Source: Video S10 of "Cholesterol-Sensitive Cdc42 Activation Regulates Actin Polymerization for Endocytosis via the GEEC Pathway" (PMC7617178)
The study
The authors ask how membrane cholesterol, the GTPase Cdc42 and actin relate to a clathrin- and dynamin-independent route of endocytosis in cultured CHO cells that express a GPI-anchored folate receptor (FRαTb line). They film GFP-tagged proteins at or near the plasma membrane by TIRF microscopy, which lights only about the lowest 100 nm of the cell.

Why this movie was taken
It is a comparison with the Cdc42 movies. The cells express dynamin 2aa-GFP, a tagged GTPase involved in clathrin-mediated endocytosis. Grey-level signal is GFP fluorescence in the TIRF field. According to the legend, cells were imaged before and after mild cholesterol depletion (methyl-β-cyclodextrin, 2 mM for 30 min in the methods). The file has one unlabelled panel, so it is not certain which condition, or whether both in turn, is shown. Recorded at 0.5 frames per second (one frame every 2 s), displayed at 2 per second; 25 frames, some possibly repeated. No clock is printed. Scale bar 2 µm.

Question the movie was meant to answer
How is dynamin 2-GFP distributed near the plasma membrane, how does its signal behave over time, and does lowering cholesterol change this or not?

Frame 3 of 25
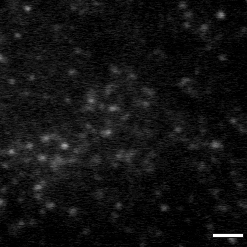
The ventral membrane of a CHO cell carries dynamin 2-GFP in scattered puncta, probably sites where clathrin-coated pits are forming or maturing, though no clathrin marker is present to prove it. Dynamin 2 is a large GTPase that cycles between a cytosolic pool and the membrane. In other cells, small amounts flicker on and off growing pits, then a burst assembles around the neck and peaks about 2–4 s before the vesicle is released (PMC3323523). The signal then falls as dynamin disperses and the vesicle leaves the thin TIRF layer.

The cell also runs a separate route for GPI-anchored proteins that uses Cdc42 and actin but not dynamin. The experiment asks whether mild cholesterol removal disturbs dynamin as well, or spares it. The opening card names only dynamin 2aa-GFP and no treatment, so this first sequence is probably the untreated state.

At this moment dozens of separate puncta, most about 0.4 µm across and so near the optical blur limit, dot a membrane field roughly 16 µm wide. Their brightness varies widely, which fits sites holding different numbers of dynamin molecules, perhaps at different stages, or at different depths. Fainter, broader patches in the central and lower-left membrane may be crowded sites or dynamin slightly deeper in the cell. One frame cannot tell turnover from stable residence.

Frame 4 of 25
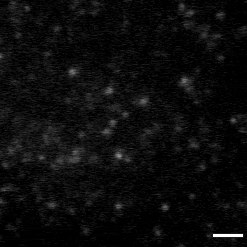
Dynamin 2 is being exchanged site by site: some membrane sites lose most of their GFP signal while others gain it, within a nominal 2 s. In the lower-left membrane, several distinct puncta fade into the diffuse background. Meanwhile, sites in the upper-left, centre and upper-right brighten, and a paired spot sharpens from a diffuse patch below the centre. Two puncta near the lower edge stay in place, so the cell has not shifted.

The whole field also dims by about a third, diffuse signal included, probably because the illumination or focus changed slightly. That exaggerates the lower-left fading, but it cannot produce gains elsewhere, nor the near-complete loss of single puncta.

The gains probably reflect dynamin recruitment, and the losses its disassembly or departure with a vesicle. Losing several neighbouring sites at once is quick for the main dynamin burst, but in fibroblasts dynamin also flickers on and off pits well before scission (PMC3323523). Local lifting of the membrane out of the TIRF layer could contribute. Neither scission nor a cholesterol effect can be read from this step.

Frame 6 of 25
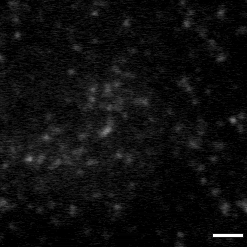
Dynamin 2 keeps redistributing among membrane sites over a nominal 4 s, and individual sites follow different time courses. The paired spot below the centre, so prominent before, collapses in one step and stays weak, as does the bright upper-left site. A larger upper-right site holds its signal one frame longer, then dims. Near the lower-right edge, a punctum strengthens over two successive frames, while a site at the far right persists throughout. Staggered gains and losses argue against bleaching or one focus change as the sole cause, and suggest local recruitment and release.

Just below the centre, two sites about 0.8 µm apart trade dominance: the upper brightens first, then the lower, leaving an elongated signal. They are probably neighbouring pits recruiting dynamin in turn, though a moving structure could look similar.

The pattern as a whole changes no faster here than in the previous step, and many positions stay occupied. Dynamin therefore seems to flicker at fairly fixed membrane sites rather than being replaced wholesale. Scission cannot be identified.

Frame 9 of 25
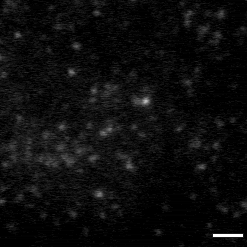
Dynamin 2 now builds up progressively at some sites, as expected if molecules keep joining an assembly. Right of centre, one weak site strengthens over three successive steps and is brightest now, with a dimmer shoulder beside it. Below and left of centre, another rises for two steps, then falls sharply. This nominal 6 s rise and fall resembles the late dynamin burst at coated pits in other cells, and probably reflects assembly followed by release. Vesicle departure could also cause the drop, but without a cargo or clathrin marker scission remains unproven.

Other sites follow their own schedules: the far-right punctum persists for two more frames and then fades, while one near the lower centre brightens, dims and brightens again, perhaps from renewed recruitment or membrane movement in depth. The elongated central signal now resolves into two weaker spots about 0.5 µm apart, supporting the neighbouring-sites reading.

Slow multi-frame rises beside single-frame flashes suggest two kinds of visit: dynamin that assembles stably, and dynamin that binds only briefly.

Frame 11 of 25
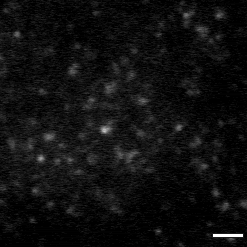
Dynamin 2 completes another build-up and loss: the site right of centre, which had gained signal over three steps, drops to a dim, spread patch within a nominal 2 s and stays well below its peak. A slow rise followed by an abrupt loss fits dynamin assembling on a pit neck and then dispersing, or leaving with a vesicle. The bright lower-centre punctum also vanishes in one step and stays absent.

New sites take over. Of the two weak central spots, the lower one brightens sharply and holds for two frames while its partner fades to a faint tail, probably because dynamin is loading onto one of two neighbouring pits. A site farther right doubles in one step and then holds, while others at the lower left and lower right strengthen more gradually.

Two upper-left puncta dim and then return at nearly the same places, one broader than before. Repeated recruitment at a persistent hotspot could explain this, but so could membrane moving in depth, so not every loss means scission. The population remains dispersed and active.

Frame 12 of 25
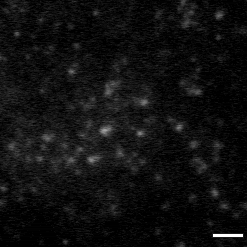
Dynamin 2 concentrates at some membrane sites while leaving others close by. Below and left of centre, a dim, broad patch gains signal and becomes a bright, slightly elongated spot, and a weak site right of the central punctum sharpens into a compact one. Both probably reflect dynamin loading onto pits already present, although membrane settling closer to the coverslip could also brighten them. Over the same nominal 2 s, a bright punctum farther left dims strongly, and one of two adjoining patches below centre fades while its neighbour remains. Such opposite changes within a few micrometres favour local exchange over a uniform shift in focus.

The central site keeps its dynamin for a third frame, now broader and less peaked, so it has not yet shown the abrupt loss seen elsewhere. Several puncta on the right also persist, while a broad upper-right patch disappears. Dynamin residence therefore differs between sites, perhaps because pits are at different stages or some are longer-lived clathrin structures.

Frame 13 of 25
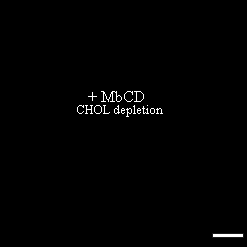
No cell is imaged here: a title card announces cholesterol depletion with methyl-β-cyclodextrin, so the missing puncta are not dynamin loss. The preceding frames therefore show dynamin before treatment, and their scattered, asynchronous recruitment and loss are the baseline. Up to about 30 min of treatment probably separates the two sequences. The card does not say whether the same cell follows; only its pattern of sites could show that.

Methyl-β-cyclodextrin draws cholesterol out of the plasma membrane. In other work, harsh extraction leaves clathrin-coated pits flat and slows their budding, whereas milder extraction can spare them. Dynamin is held at pits largely by PI(4,5)P2 and SH3-domain partners, so a mild dose might leave its cycle intact. If so, dispersed puncta should keep appearing and fading; stalled pits might instead hold dynamin longer or recruit less.

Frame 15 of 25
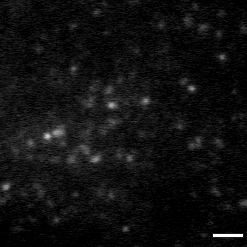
Dynamin 2 still gathers at discrete sites on the ventral membrane after cholesterol depletion: dozens of separate puncta dot this first treated frame. This is the same cell in the same place, because the puncta fall largely where they did before treatment; the site right of centre that loaded dynamin so strongly earlier carries it again within about 0.1 µm of the old position. Such hotspots probably mark lasting clathrin structures or membrane patches where pits form again and again, both known on the adherent surface of other cells (PMC2731173).

As in the untreated sequence, most puncta are half a micrometre across or less, widely spaced and very unequal in brightness. The brightest include a pair about 0.8 µm apart left of centre and compact spots near the centre, among many dim patches. The treatment has therefore not stripped dynamin from the membrane or massed it into large aggregates, so whatever recruits it survives at least in part.

This supports spared recruitment, not yet spared turnover. Pits stalled by cholesterol loss could also hold dynamin, and would look much the same in one frame. The test is whether these sites now gain and lose signal as asynchronously as before.

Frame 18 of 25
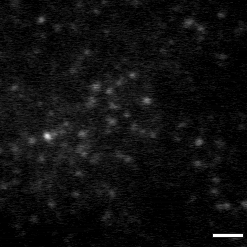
Dynamin 2 still turns over site by site after cholesterol depletion. Over a nominal 6 s, the bright central punctum collapses in one step and stays weak, and a site to its right fades over two steps. New compact spots appear in the upper-left and right membrane, while an elongated pair near the lower-right edge gains signal more gradually. The punctum just right of centre holds throughout, so site lifetimes still differ, as they did before treatment.

In the left-hand pair, one member strengthens for two steps and then begins to dim, while its partner declines to a faint tail. Two neighbouring pits at different stages probably explain this.

These opposite changes argue against dynamin being generally locked onto stalled pits. They suggest that its recruitment and release tolerate this mild depletion, probably because the coat, PI(4,5)P2 and protein partners still work. Modest changes in rate could go unnoticed in so few frames, and cycling dynamin does not prove that vesicles are released.

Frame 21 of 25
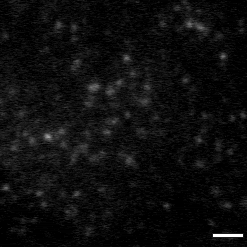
Dynamin 2 keeps cycling at separate sites in the cholesterol-depleted cell, and some sites that lost it are loaded again. A far-right site, compact when the treated sequence began but dim since, roughly doubles its signal in one step and is a compact punctum in the latest frame. It has probably recruited dynamin afresh. The punctum just right of centre, which held earlier, weakens and is now a broad patch, while the upper-left one fades within two steps. A site above centre appears only in the latest frame.

In the left-hand membrane, the bright punctum persists while dimming. A neighbour about 1 µm away flares for one frame, then falls sharply; it had already brightened and faded nearby a few frames earlier. Repeated flashes at one place fit dynamin flickering on a persistent pit or hotspot, as reported in fibroblasts (PMC3323523), although a brief change in membrane depth could mimic a single flare.

The renewed loading and short bursts both resemble the baseline, strengthening the case that mild depletion spares dynamin turnover. Scission remains untested, and small rate changes could escape this sampling.

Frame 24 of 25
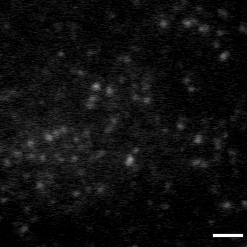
Dynamin 2 is still loading onto and leaving separate sites in the cholesterol-depleted cell, with residence times that differ widely. Just below the centre, a diffuse patch gains signal and tightens over three steps into the brightest punctum in the field, beside a small, weaker neighbour. This nominal 6 s rise probably reflects dynamin collecting at a maturing pit; its loss has not been seen. The site above centre, by contrast, drops out within one step and returns only as a faint patch, while the far-right punctum holds throughout.

The left-hand punctum stays bright for two more frames, joined to a fainter tail, before dimming; the tail probably comes from neighbouring sites too close to resolve. In the upper right, a pair fades and then reappears with an added neighbour, consistent with a hotspot or with membrane moving in depth.

Continued build-up and release, as before treatment, support the view that mild depletion largely spares dynamin cycling, though vesicle release and exact rates remain untested.

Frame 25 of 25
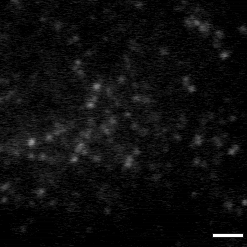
Dynamin 2 is still exchanging between membrane sites at the end of the cholesterol-depleted sequence. The punctum just below the centre, which built up over three steps, now dims and spreads within a nominal 2 s. Part of its signal remains, so this is probably the start of dynamin release, though the membrane lifting slightly could look similar. An upper-right punctum drops out completely, while a dim patch at the far right becomes a compact spot.

Neighbouring sites again follow separate schedules. In the left-hand membrane one punctum, the same neighbour that flared earlier, strengthens as another about 1.2 µm away weakens, and a new cluster gathers signal to their right. Left of centre, one of two sites about 0.9 µm apart holds while the other fades.

Dynamin therefore keeps its dispersed puncta and asynchronous turnover after mild depletion: about 44 puncta are visible per frame, against 46 at baseline. This fits a dynamin cycle largely insensitive to this dose, but without complete lifetimes or a cargo marker, modest rate changes and failed scission remain possible.

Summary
Dynamin 2 cycles between the cytosol and small sites on the ventral membrane of a CHO cell. These are probably clathrin-coated pits, where in other work dynamin collars the neck and helps cut the vesicle free.

Before treatment (frames 3–12, nominally 18 s), dozens of dynamin puncta gained and lost signal on separate schedules. One site right of centre built up over three steps to a peak in frame 9, then fell within 2 s, by frame 10, while other sites persisted. Between frames 3 and 4 the whole field also dimmed by about a third, which is not dynamin loss.

The card in frame 13 announces cholesterol depletion; the true time gap is unknown. Afterwards (frames 15–25, nominally 20 s), the same cell still formed scattered dynamin puncta, many at the old positions. A central site collapsed by frame 16, a far-right site dimmed after frame 15 and was loaded again at frame 20, and one below centre rose over about 6 s by frame 24, then dimmed in frame 25. Dynamin probably continued its recruitment and release, although movement of membrane in depth could mimic some changes, and no frame proves scission.

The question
The movie answers much of it, for one cell. Dynamin 2-GFP sits in dispersed puncta about 0.4 µm across, near the optical limit and unequal in brightness, both before (frames 3, 9) and after depletion (frames 18, 25). About 46 puncta were detected per frame before and 44 after, with matching typical brightness. The same count fell by about a third, from 62 to 42, in the study's Cdc42 movie (S5), so it can register a cholesterol effect.

Turnover also looks alike. Sites gain and lose signal asynchronously in both sequences (frames 3–12 and 15–25), and the pattern's similarity to itself falls from about 0.65–0.67 after 2 s to 0.49–0.53 after 18 s in each. Dynamin is neither lost from the membrane, massed into aggregates nor locked in place.

Mild cholesterol depletion therefore causes no detectable change in dynamin's distribution or short-term turnover. This is one field, with short sequences and no full lifetimes, cargo or cholesterol measurement, so modest rate changes and failed vesicle release remain possible.

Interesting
1. Dynamin returns to the same places across the title card: about 59% of average site positions after depletion lie within 0.2 µm of one before it, against 4% expected by chance. The same cell was filmed twice, and its hotspots outlast treatment. Confident about the overlap, not its cause: sites could be long-lived clathrin plaques or hotspots where pits form repeatedly, both known on adherent surfaces (PMC2731173). Add a clathrin marker and film through the treatment.

2. Neighbouring sites about 0.5–1.2 µm apart sometimes change in opposite directions (frames 6, 11, 18, 25), which might suggest competition for dynamin. Across all close pairs, however, opposition is no stronger than expected from independent sites blurred together, so separate schedules explain it. Moderately sure, as close pairs are few. Longer, faster imaging would test for weak competition.

3. Dynamin's diffuse signal is several-fold higher in the central and left membrane than at the lower right, in both conditions. Closer adhesion, local PI(4,5)P2 or uneven illumination could explain this. Sure of the difference, unsure of the cause. Co-image a uniform membrane marker and a PI(4,5)P2 probe.

